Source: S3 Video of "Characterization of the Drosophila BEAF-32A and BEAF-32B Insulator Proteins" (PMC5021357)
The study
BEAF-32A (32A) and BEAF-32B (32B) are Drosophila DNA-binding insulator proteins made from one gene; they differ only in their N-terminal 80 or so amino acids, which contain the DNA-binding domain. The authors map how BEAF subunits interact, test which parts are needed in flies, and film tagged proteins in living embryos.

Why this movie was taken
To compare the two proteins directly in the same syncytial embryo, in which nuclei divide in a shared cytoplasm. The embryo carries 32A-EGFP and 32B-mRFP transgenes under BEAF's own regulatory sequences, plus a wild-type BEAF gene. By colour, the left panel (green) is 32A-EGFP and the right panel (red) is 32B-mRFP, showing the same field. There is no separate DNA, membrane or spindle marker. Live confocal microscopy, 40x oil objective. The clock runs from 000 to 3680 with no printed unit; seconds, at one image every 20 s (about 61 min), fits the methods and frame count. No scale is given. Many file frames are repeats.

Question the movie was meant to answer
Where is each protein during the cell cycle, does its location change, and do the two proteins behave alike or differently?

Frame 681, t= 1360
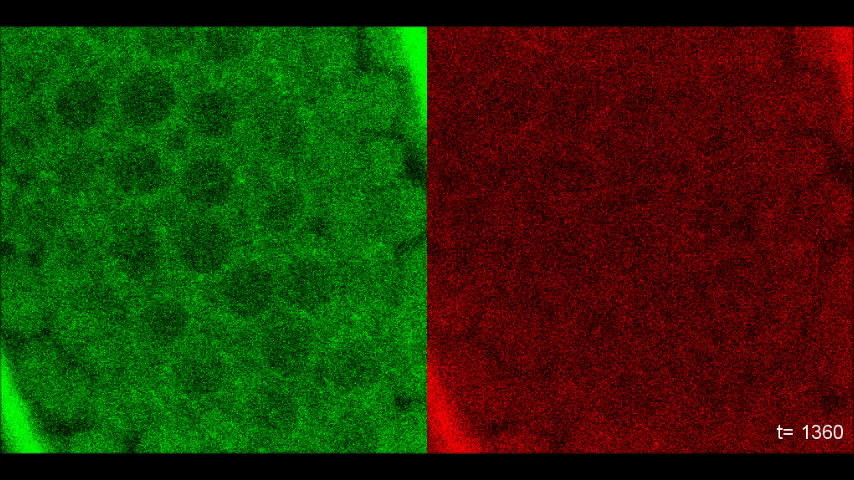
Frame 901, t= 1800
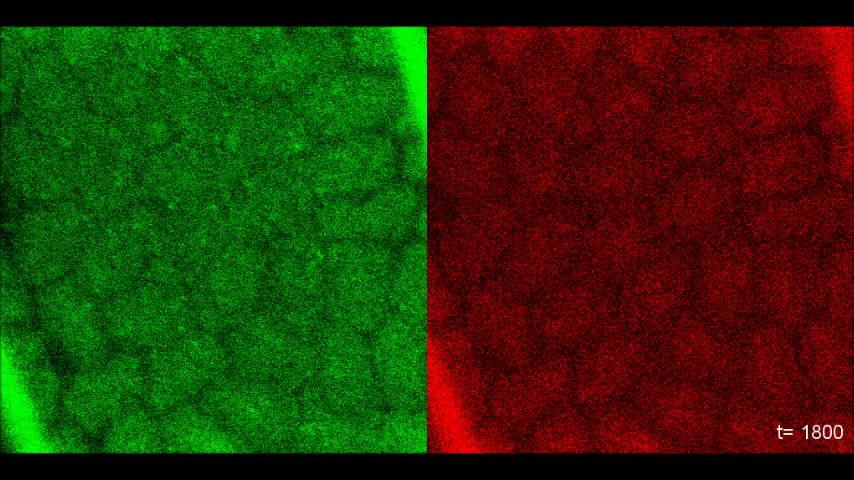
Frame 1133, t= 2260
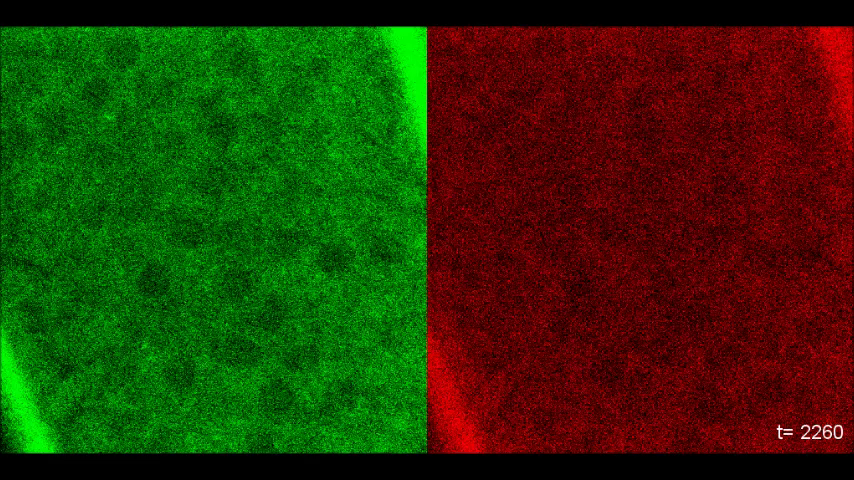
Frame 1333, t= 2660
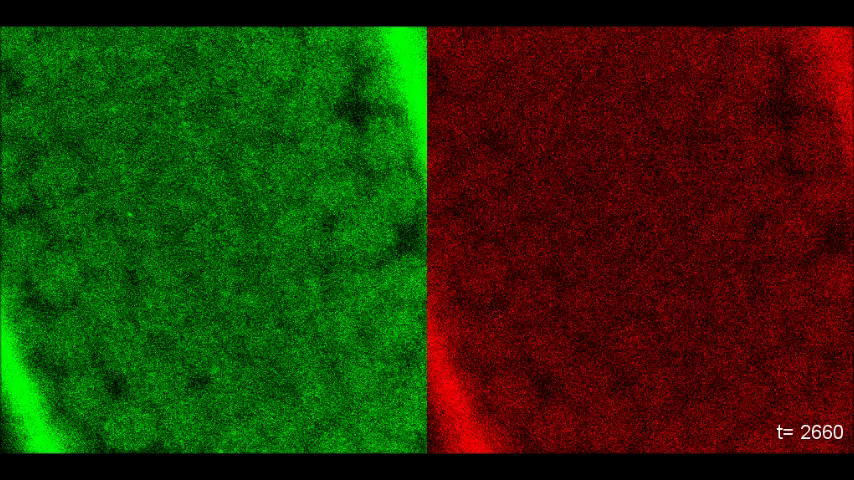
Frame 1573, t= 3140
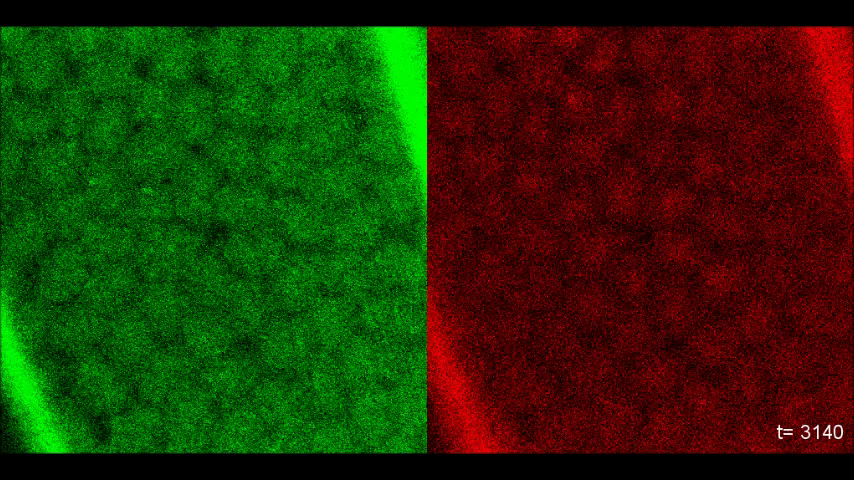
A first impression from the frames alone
Divergent partitioning implies the isoforms do not move as one freely mixed complex. The two proteins share the C-terminal region through which subunits associate. If most protein were in randomly mixed complexes, both labels should have similar nuclear/cytoplasmic ratios. Instead the frames show 32B level while 32A is about a quarter low, then 32B-rich patches with only faint 32A. Inference: much of the cytoplasmic pool may be unassembled or isoform-sorted, mixed complexes may exchange subunits, or only 32B-rich assemblies enter. Untagged wild-type BEAF dilutes the labels and weakens the argument.

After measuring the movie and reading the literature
Two BEAF isoforms share nuclei unequally
In one living fly embryo, one form of an insulator protein evens out between nuclei and cytoplasm while its sister form stays about a quarter lower inside the same nuclei; the source paper already reports this difference, and it does not show that the two forms travel in separate complexes.

Three decisive tests are missing: swapped tags, a measure of binding, and a second syncytial embryo with both labels. The cause is therefore untested, and every count below comes from one embryo unless another movie is named.

BEAF-32A and BEAF-32B differ only at their DNA-binding ends and share the part by which they stick together. The first reader saw them split differently between nucleus and cytoplasm and argued that they cannot move as one freely mixed complex. The observation holds; the argument holds only in part.

Late in the second interphase, 22 of 22 tracked nuclei held relatively more 32B than 32A (nuclear/cytoplasmic ratio 1.02 versus 0.78), whatever uniform background was subtracted (21-22 of 22). Nuclear red rises in absolute terms, so bleaching is not the cause, and red does not leak into green. A gap of 0.05 was already there at the start, and a small one is present in mitosis, so part of it may come from the labels or from green background. In the last interphase both become level together, then 32B-rich patches appear, 32B exceeding 32A in 14-15 of 15 and 32A enriched in all. No DNA marker proves the patches are nuclei.

Does this show that the proteins are not freely mixed? No. Equal ratios follow from random mixing only if every complex enters alike. Random dimers or trimers in which 32A-containing complexes enter less well give the observed ratios. What is excluded, if the tags report equally, is that all BEAF complexes partition alike. In the second interphase 32A was not later than 32B; it rose alongside it about half as far. The third interphase, in weaker data, has 32B leading.

Repetition is weak. S7, an older embryo, shows the same direction. S4, 32A alone, becomes almost level by eye, so embryos may differ as much as isoforms. S5 ends too early.

The source paper has the substance. It says 32B often enters earlier, shows it in Fig 5D,E from this movie, notes that some embryos lack the difference, and remarks on it because the isoforms share an interaction domain. What I add is numbers, the lag test, the late patches and the logical limit. Searches found no other report. The finding is real in this embryo, modest, and already published in substance.

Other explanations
1. Separate or sorted pools as the main cause (the first reader's reading): about 15%. For: unequal ratios in 22 of 22 nuclei. Against: no lag of 32A and frame-to-frame changes correlate at 0.92. That correlation is weak evidence, because shared position or focus error produces it too, and nucleus-level correlation falls from 0.93 to 0.41 as the gap opens, which fits sorting or simply less contrast in red.
2. Tag effect: mRFP matures more slowly than EGFP (established knowledge), so green includes newer, cytoplasmic protein. About 15%. For: 32A-EGFP is the less nuclear label in S7 too (raw N/C 1.7-2.0 vs 2.4-2.8) and slightly lower in mitosis. Against: the early gap is small. Untested without a swap.
3. Green cytoplasmic autofluorescence that is kept out of nuclei: about 12%. Uniform offsets are ruled out (21-22 of 22 nuclei for all seven pairs), but a background confined to cytoplasm and making about 24% of its green would reproduce 0.78 from 1.02 (my arithmetic). For: small standing gap. Against: the paper reports low background; that share predicts about 0.30 early where 0.35 is seen; S1 cytoplasm is only 12-18 grey levels, at unknown gain.
4. Bleaching, low red signal or spectral bleed: about 3%. Red reads 0.51-0.61 by the same methods earlier.
5. Focus drift: cannot separate two channels in one plane. Green nuclear edges stay sharp and shift outward only slightly by t=1640-1720 (radial profiles), but drift may add to the shared rise.

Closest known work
Nearest, opened: PMC5021357 (source). Same: the difference, from this very movie, and nearly the same inference about BEAF-BEAF interaction. Left as new: the numbers (22 of 22 nuclei), the absence of a 32A lag in this embryo's second interphase, the late 32B-rich patches, and the point that unequal ratios do not disprove random mixing.
PMC9635645 (passages opened): 32B has the dominant DNA-binding activity; no isoform localisation in the passages seen.
PMC13025758 (passages opened): 32B transgene rescues the null, 32A does not; no embryo localisation in the passages seen.
PMC9897672 (passages opened): BEAF-32 profiling and depletion in early embryos; no isoform comparison in the passages seen.
PMC5973196 and PMC10573801: title and abstract openings only, not opened.
Seven searches returned no other paper on 32A versus 32B nuclear entry.

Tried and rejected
Scoring discs in the frame they were picked in: biased, replaced by neighbouring frames. Picking the darkest green discs each time exaggerates the plateau gap (0.74 vs 1.01); the tracked set gives 0.78 vs 1.02. Wide-area S4 ratios were dominated by edge gaps; repeated in the centre, where picked dark discs still read 0.82-0.97, so 'almost level' rests on averaged pictures by eye. Half-rises equal at t=1304 from curve means were retested per nucleus and bootstrapped. Inferring complex composition from ratios failed, since random mixing fits too. Late per-patch correlations of 0.49-0.78 may reflect shared energid shape and focus, and earlier points were as low as 0.06, so I do not lean on them. S1 background not transferable, gain unknown.

